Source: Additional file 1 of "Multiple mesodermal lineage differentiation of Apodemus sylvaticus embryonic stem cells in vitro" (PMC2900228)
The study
The authors work with AS-ES1, an embryonic stem cell line from the wood mouse Apodemus sylvaticus. They form embryoid bodies (EBs, cell aggregates) in hanging drops, let them attach to gelatin-coated plates, and test whether reagents used to direct mouse ES cells towards mesodermal cell types also work on this line.

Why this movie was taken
It belongs to the cardiomyocyte part of the study. According to the methods, EBs were kept in hanging drops for 2 days, in suspension with 1 µM 5-azacytidine for 3 days and without it for 2 more days, then plated in medium with 0.4 mM ascorbic acid. The movie shows living EB outgrowth 21 days after plating, on an Olympus phase-contrast microscope. Single panel, transmitted light; no fluorescent marker or stain is described for it, so brightness and tint report no specific molecule. 51 frames, 352 by 288 pixels; frame interval, real duration and scale are not given, and no clock or scale bar is visible in the frames supplied.

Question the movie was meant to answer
How do the cells of the outgrowth behave over the clip under these conditions: is there any movement, and if so where and with what pattern in time?

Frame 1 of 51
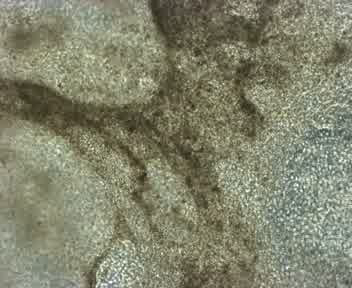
Three weeks after plating, the wood mouse embryoid body has grown into a layered tissue. Thick cords of packed cells, dark in transmitted light because of their depth, run between thinner, paler and granular regions. One stout cord borders a smooth, rounded pale area, then meets a broader mass and splays into narrower strands. The pale areas could be thin cell sheets or fluid-filled, cyst-like spaces; nothing here identifies cell types.

The treatment aims at heart muscle. 5-azacytidine blocks DNA methyltransferases and can release silenced developmental genes, while ascorbic acid promotes cardiac differentiation in mouse ES cells, probably partly by supporting collagen matrix. In mouse cultures, the resulting immature cardiomyocytes depolarise spontaneously; calcium entry and release drive their sarcomeres, and gap junctions spread the excitation so that a patch shortens together and tugs on passive neighbours.

The clip tests whether this outgrowth does the same. Coupled cardiomyocytes should give repeated, local shortening and recoil at a fairly regular rhythm. Skeletal myotubes, which 5-azacytidine can also induce, would more likely twitch irregularly; crawling cells would move slowly without recoil, and stage drift would shift everything equally. This single frame gives the resting reference only: the cords' architecture would let them transmit force, but contraction cannot yet be judged.

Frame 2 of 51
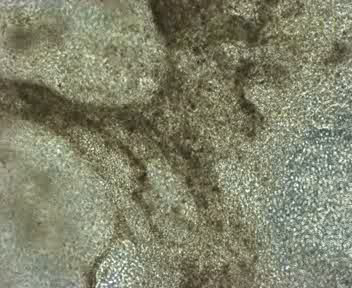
The outgrowth already moves. The upper part of the broader mass, just below its dense upper edge, shifts by about one pixel toward that edge between frames 1 and 2, while the rounded pale area beside it and the far pale regions stay still. The shift fades with distance: the kinked strand at the mass's far margin is drawn the same way by less than half a pixel. Stage drift would carry everything equally, and flicker would not give neighbouring grains one direction, so cells are probably pulling on attached tissue.

A group of muscle cells shortening together would do this: calcium lets myosin pull on actin, and junctions and matrix hand a weakening share of the pull to neighbours. From two frames alone it could also be recoil from an earlier pull, so the return matters. The stout cord and splayed strands hold their places.

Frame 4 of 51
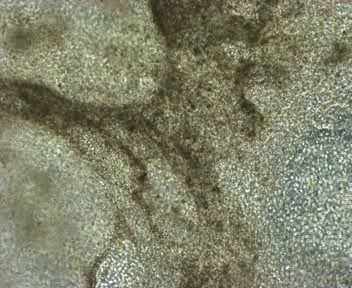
The patch below the dense upper part recoils and then starts to pull again. At frame 3 its grains return almost to their frame 1 positions, and at frame 4 they move about half a pixel back toward the dense edge, along the same line. Frame 2 therefore caught the shortened state: tissue that shortens, relaxes and repeats behaves like muscle, whereas crawling cells would not come back.

The pull does not start everywhere at once. At frame 3, while the upper patch is relaxed, the flank of the mass beside the corner of the rounded pale area shifts slightly, which suggests a second group of cells with its own timing. The kinked strand is drawn inward a little at frame 4, as a passive neighbour might be. The stout cord and splayed strands do not move, so the force is spent within the mass.

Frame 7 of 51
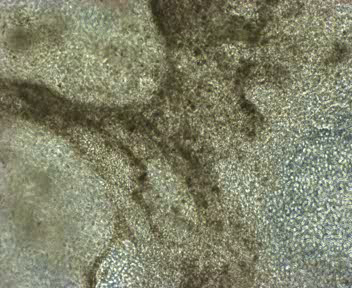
The second contraction of the upper patch peaks and ends. Its grains are pulled almost one pixel toward the dense edge at frame 5, along the same line as before, and are back at rest at frame 6. Quick release after each pull fits myosin letting go as calcium is cleared, with stretched matrix and neighbouring cells restoring the tissue.

Other groups move at other moments. A small patch beside the lower end of the outermost splayed strand shifts by about a third of a pixel at frame 5, recovers at 6 and shifts again at 7. The flank beside the rounded pale area moves at frame 6, just as the upper patch relaxes. A single pacemaker driving the whole mass through gap junctions should bring these sites in together or in a fixed order. They are therefore probably separate contractile groups, although frames this far apart could hide a conducted wave. The kinked strand's main bend and the stout cord keep their shape.

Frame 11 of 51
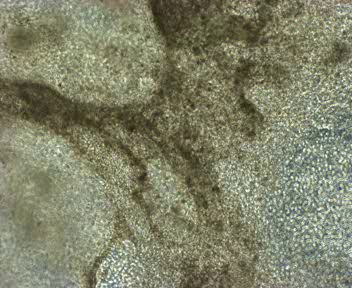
After a short rest, most of the outgrowth's contractile sites pull together. At frame 8 only the flank beside the rounded pale area and the small lower patch shift slightly, and frames 9 and 10 are still. At frame 11 the upper patch moves just over one pixel toward the dense edge, the flank follows in nearly the same direction, and the kinked strand is drawn inward by about half a pixel.

The stout cord now joins for the first time. Its border with the rounded pale area bulges outward by almost one pixel while its opposite border hardly moves, so the cord thickens by roughly 2%, and tissue farther along it is drawn slightly toward the bulge. A bundle that shortens at nearly constant volume should thicken this way, so muscle cells probably lie in the cord too.

Both sites could share an excitation at this moment, or two independent rhythms could coincide; one joint event can't tell. The lower patch stays still.

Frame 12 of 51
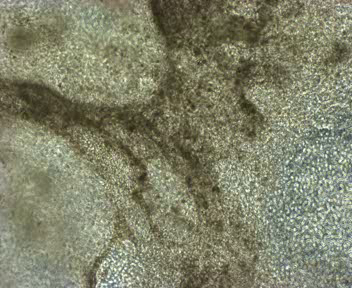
The outgrowth relaxes after the joint contraction. By frame 12 the upper patch, the flank and most of the kinked strand have moved back along the line they were pulled, close to their positions at frames 9 and 10. The cord's bulge sinks back too, though its border remains slightly proud of where it lay before, so it may relax more slowly or be held by the matrix around it.

Return within one frame, at several sites, is what separates a twitch from crawling or lasting remodelling. In muscle it follows when calcium is pumped back into its stores and myosin detaches, so that stretched junctions and matrix pull the tissue to length. The recovery itself needs no further active force. The frame interval is unknown, so neither the speed of relaxation nor the length of the twitch can be given.

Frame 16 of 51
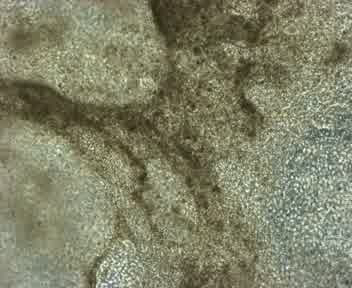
Contraction passes between separate sites. At frame 13 the flank beside the rounded pale area and the small lower patch shift by about a third to half a pixel while the upper patch stays relaxed. Everything is still at frame 14. The upper patch then begins to pull at 15 and reaches nearly one pixel at 16, when the cord's border bulges again.

Texture coarsens across the whole picture at frame 16 because the frame is encoded afresh, but the pull is separate from that: it was already under way at frame 15, keeps its usual direction, and the pale areas do not shift.

The flank moving without the upper patch shows that the upper patch is not its only driver. Poorly coupled islands of cardiomyocytes could pace themselves in this way, and skeletal myotubes could twitch independently too. The upper patch's build-up over two frames, compared with the single-frame peak at frame 11, may only reflect when each frame happened to sample the twitch.

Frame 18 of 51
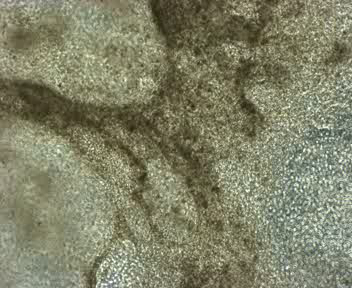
The upper patch has relaxed by frame 17, but the stout cord has not: its border is still raised by about half its earlier bulge, and it settles only by frame 18. The cord therefore seems to stay shortened longer than the mass, or to start later. Different kinetics or loose coupling would explain either; a rigid tissue moved by one puller would release at both ends together.

The margin by the kinked strand is also still drawn slightly inward at frame 17, although the upper patch has let go, so it may have a small contractile group of its own as well as being towed. At frame 18 the small lower patch beside the outermost splayed strand shifts by about a third of a pixel while the other sites rest. The grain sharpening over the whole field is detail returning after the fresh encoding and is unrelated to these local shifts.

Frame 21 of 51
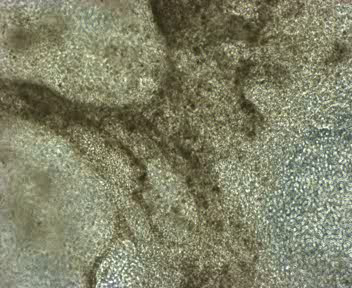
The cord and the mass contract in turn. At frame 19 the cord's border bulges again and the flank beside the rounded pale area shifts, with the upper patch nearly still. The cord swells further at frame 20, when the mass is at rest. At frame 21 the order reverses: the upper patch pulls just over one pixel toward the dense edge, taking the kinked strand with it slightly, and the cord returns to near rest.

This alternation is good evidence that the cord contracts on its own and is not simply tugged by the mass. A passive strip would bulge only when its neighbour pulled. The cord and upper patch moved together at frames 11 and 16, so they may sometimes share an excitation or merely coincide. If cardiomyocytes are responsible, gap-junction coupling between the two regions is probably weak or interrupted by non-muscle cells. Spontaneously twitching myotubes, which need no such coupling, would also fit.

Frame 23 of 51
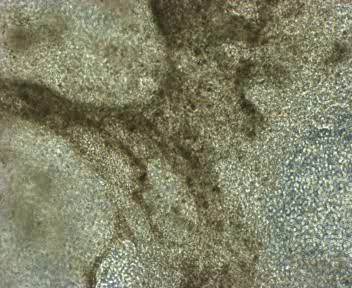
The upper patch recoils at frame 22, so the large pull at frame 21 was another brief twitch. Its grains retrace about three quarters of a pixel, and the kinked strand and the flank of the mass settle with it. The dark grains just below the dense upper part look crisper partly because they are back at rest, as they were before the pull.

At frame 23 the upper patch stays relaxed. The margin by the kinked strand shifts inward by about a quarter of a pixel on its own, and the flank shows a hint of movement. Tissue merely towed by the upper patch should not move while that patch rests, so a small contractile group near the strand is possible. The movement is close to the smallest this compressed picture can show. The stout cord stays flat through both frames, so its earlier run of bulges has paused.

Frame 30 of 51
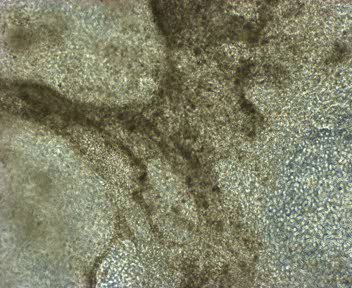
The mass contracts once more and then has its longest rest so far. At frame 24 the upper patch pulls nearly one pixel toward the dense edge, the flank and kinked strand move with it, and the small lower patch shifts too; by frame 25 all have recoiled. Frame 26 is almost a copy of frame 25, so it adds little and suggests the frames may not be evenly spaced in real time. Frames 27 and 28 show only faint movement.

The lower patch shifts alone at frame 29. At frame 30 the stout cord, flat since frame 21, bulges outward by about 0.7 pixel, and the flank and the margin by the kinked strand are drawn inward, yet the upper patch stays still. The cord and flank have moved together before, so they may be better coupled to each other than to the upper patch. The cord's return after several quiet frames looks like bouts of activity. Bursting pacemaker cells or spontaneously twitching myotubes could produce that.

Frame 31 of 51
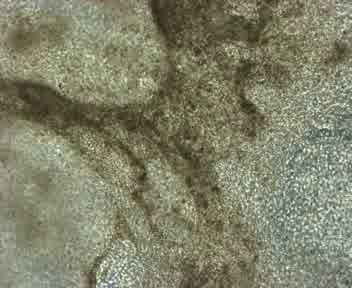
The flank and kinked-strand margin relax at frame 31, while the stout cord stays partly contracted. Its border is still raised by about two thirds of a pixel compared with the flat cord at frame 29. The upper patch remains at rest. The cord outlasted the mass at frame 17 as well, so its cells may relax more slowly, or frame 31 may catch the start of a further pull.

The coarse texture over the whole field comes from the picture being encoded afresh, 15 frames after the last time, and is not a heartbeat. It does not account for the cord's bulge, which was already present at frame 30. Loss of fine detail could hide very small shifts in the mass here. The contrast between sites still argues against one synchronous beat: the cord and the tissue around it are not in the same phase of the cycle.

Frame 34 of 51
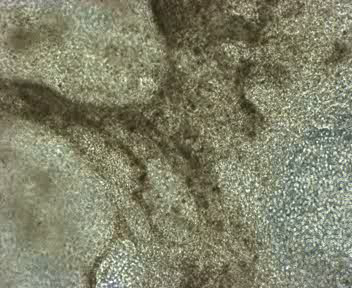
The cord keeps contracting while the mass joins in briefly. At frame 32 the cord's border rises by almost one pixel from its flat position, the flank beside the rounded pale area is drawn inward, and the upper patch makes a weak pull of about a third of a pixel. At frame 33 the mass has let go but the cord is still raised, and the small lower patch shifts alone. At frame 34 the cord settles as the upper patch begins a stronger pull of about half a pixel.

The cord has now been raised for four frames, with a slight dip at frame 31. This could be one long contraction or several close twitches that the frames do not separate. In muscle, twitches that come before full relaxation add up, and skeletal fibres can fuse them into a sustained contraction more readily than cardiac cells, whose long refractory period prevents it. The unknown frame interval keeps this from deciding the cell type.

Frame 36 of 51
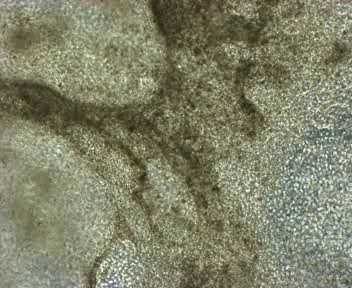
The upper patch completes its pull at frame 35, moving nearly one pixel toward the dense edge, and recoils at frame 36. The cord is almost flat while this happens. At frame 36 activity passes to other sites: the cord's border bulges again by about half a pixel, the flank beside the rounded pale area is drawn inward by half a pixel, and the small lower patch moves slightly.

The grain in the mass therefore rearranges at frame 36 for two reasons, one part recoiling as another contracts. The flank and cord again move together without the upper patch, as at frames 19 and 30. Shared excitation running along the tissue that joins them is a reasonable guess, but nothing here reports voltage or calcium. The upper patch keeps the same direction and nearly the same reach in most of its pulls, as expected if the same aligned cells shorten against the same attachments.

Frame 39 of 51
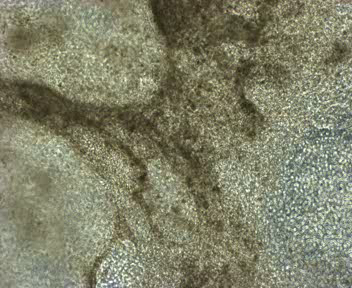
The outgrowth rests at frame 37 and then contracts at one site after another. At frame 38 the stout cord bulges by about half a pixel while the mass stays still. At frame 39 the cord sinks most of the way back and the upper patch pulls about three quarters of a pixel toward the dense edge, drawing grains and nearby tissue the same way. The small dark grains near the middle of the mass are redrawn as the tissue shifts under this pull.

The cord's separate twitch again shows that it does not need the mass to move it. The sequence from cord to upper patch could be a slow conducted wave, but the opposite order occurred between frames 35 and 36, and at frame 11 both moved together. A fixed pathway with one pacemaker should keep its order, so loosely coupled or independent groups fit better.

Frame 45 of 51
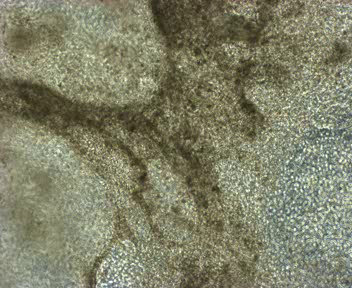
The pull that began at frame 39 peaks at frame 40, when the upper patch has moved just over one pixel and the flank and kinked strand are drawn toward the dense edge with it. All of it recoils by frame 41. The stout cord stays almost flat, so a strong contraction of the mass does not visibly tug it. That makes the cord's own bulges more likely to be active.

The outgrowth is then nearly quiet. At frame 42 the small lower patch shifts by about a third of a pixel and the upper patch makes a faint pull; frames 43 and 44 are still, and the lower patch moves once more at frame 45. The cord has stopped after its bout between frames 30 and 38, as it did after frame 20. Such pauses can come from pacemaker cells that fire in bursts, or from fatigue or refractoriness in weakly driven cells; the movie does not distinguish these.

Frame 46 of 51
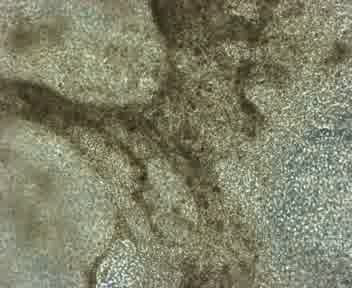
The outgrowth is close to rest at frame 46. The upper patch, the flank and the kinked strand show no clear pull, the small lower patch has relaxed from its shift at frame 45, and the cord's border lies flat. Texture coarsens across cords and pale areas alike because the picture is encoded afresh, 15 frames after frame 31, so that change has no biological rhythm.

Comparing these freshly encoded frames still tells us something, because none inherits detail from the frame before. At frame 16 the upper patch was pulled about half a pixel away from where it lies now, and the cord was raised at frames 16 and 31 but not here. The local movements are therefore real changes in the tissue. The cells are also back near their early resting layout, so repeated twitching has left no lasting shortening.

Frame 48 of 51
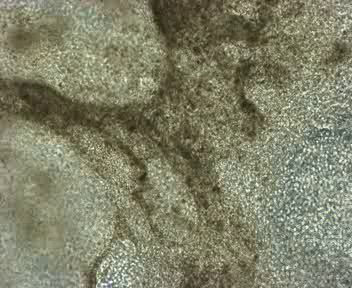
The outgrowth makes its second broad contraction. At frame 47 there is only a slight inward shift near the kinked strand. At frame 48 the upper patch pulls nearly one pixel toward the dense edge, the flank and kinked strand follow, and the stout cord bulges into the rounded pale area by almost one pixel after about nine frames near rest. The small lower patch stays still, as it did at frame 11.

The cord's opposite border does not move out to match, so the cord thickens there by about 2%, and tissue along it is drawn toward the bulge. Cells keep nearly constant volume over a twitch, so this is what active shortening should look like. The cord's interior also regains fine grain after the fresh encoding, but that cannot push one border outward.

As at frame 11, the cord and the mass start together. They may sometimes share an excitation, although groups with separate rhythms will also coincide now and then.

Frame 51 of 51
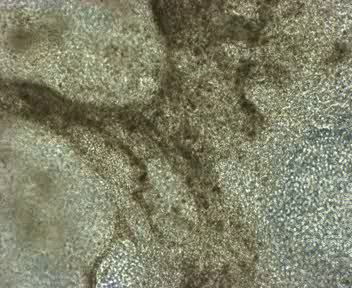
The broad contraction lasts through frame 49 and then ends site by site. At frame 49 the upper patch is still pulled nearly one pixel, the flank reaches its largest shift, and the kinked strand is drawn in with them. By frame 50 the upper patch has recoiled while the cord remains raised by about half a pixel. At frame 51 the cord is sinking, and the flank beside the rounded pale area pulls once more without the upper patch.

The outgrowth therefore ends the clip still contracting. The repeated pull and recoil along fixed directions, with the far pale areas motionless, show contractile tissue, most likely muscle. They do not show which muscle: separate cardiomyocyte islands with weak coupling would beat out of step like this, and so would skeletal myotubes. Known timing with calcium imaging, then troponin and myogenin staining of the same sites, would separate them.

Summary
Three weeks after plating, the wood mouse embryoid body has become a layered tissue of dense cords, a broader granular mass and pale areas, and parts of it contract repeatedly throughout the clip. The movements are small, one pixel or less for most tissue, but they are local, share a direction among neighbouring grains, and return. Just below the dense upper part of the mass, a patch pulls toward that edge and recoils at frames 2, 4–5, 11, 15–16, 21, 24, 32 (weakly), 34–35, 39–40 and 48–49. The pull weakens with distance, drawing the kinked strand in by up to half a pixel, as expected where junctions and matrix pass force to neighbours.

Other groups move at other times: the flank of the mass beside the rounded pale area, a small patch beside the outermost splayed strand, and the stout cord. The cord's border bulges by almost one pixel, thickening it by about 2%, in bouts at frames 11–20, 30–38 and from 48. The far pale areas do not contract. Whole-field coarsening at frames 16, 31 and 46 is picture re-encoding. Between contractions the tissue returns to nearly the same layout, with no visible net crawling or tightening.

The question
Yes, there is movement: brief pulling and recoil at several separate sites, strongest in the upper part of the broader mass and along the stout cord. The upper patch contracts about ten times in 51 frames, at intervals of about 3 to 8 frames. The sites coincide at frames 11 and 48–49 but often act alone, for example the cord at frames 20 and 38 and the upper patch at frame 21.

No fixed period can be shown for the upper patch. Most twitches last only one or two frames, so a regular beat could look uneven through coarse sampling, and frame 26 nearly repeats frame 25. The real rate is unknown. The movie shows spontaneously contractile tissue, most likely muscle. It cannot say whether the cells are cardiac or skeletal.

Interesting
1. The sites contract partly independently. Cardiomyocyte islands with too few gap junctions between them could each follow their own pacemaker; mouse cardiomyocytes in culture beat spontaneously at differing intervals, and clusters synchronise when they are joined (PMC8178324). Independent myotubes are the main alternative, since myotubes derived from human pluripotent cells also contract spontaneously (PMC4672046), and 5-azacytidine raised both cardiac and skeletal markers in human mesenchymal stem cells (PMC3878477). Confidence in the separate timing is high, in its cause low. Fast calcium imaging, connexin-43 and troponin or myogenin staining, and a gap-junction blocker would test it.

2. The cord contracts in three bouts with quiet spells of about nine frames between them, and can stay raised after the mass has relaxed. Bursting pacemaker activity, summed twitches or slow relaxation could each do this. Three bouts are too few to prove a cycle. A longer recording with known frame timing, and electrical recording from the cord, would help.

3. The upper patch pulls along the same line each time, and the cord thickens where it bulges. Aligned contractile cells are a reasonable guess, perhaps helped by collagen laid down with ascorbic acid, although in mouse ES cells ascorbic acid also acts through SMAD1 signalling (PMC5726630). Sarcomere and collagen imaging, and blebbistatin to stop myosin, would test whether active shortening causes these movements.

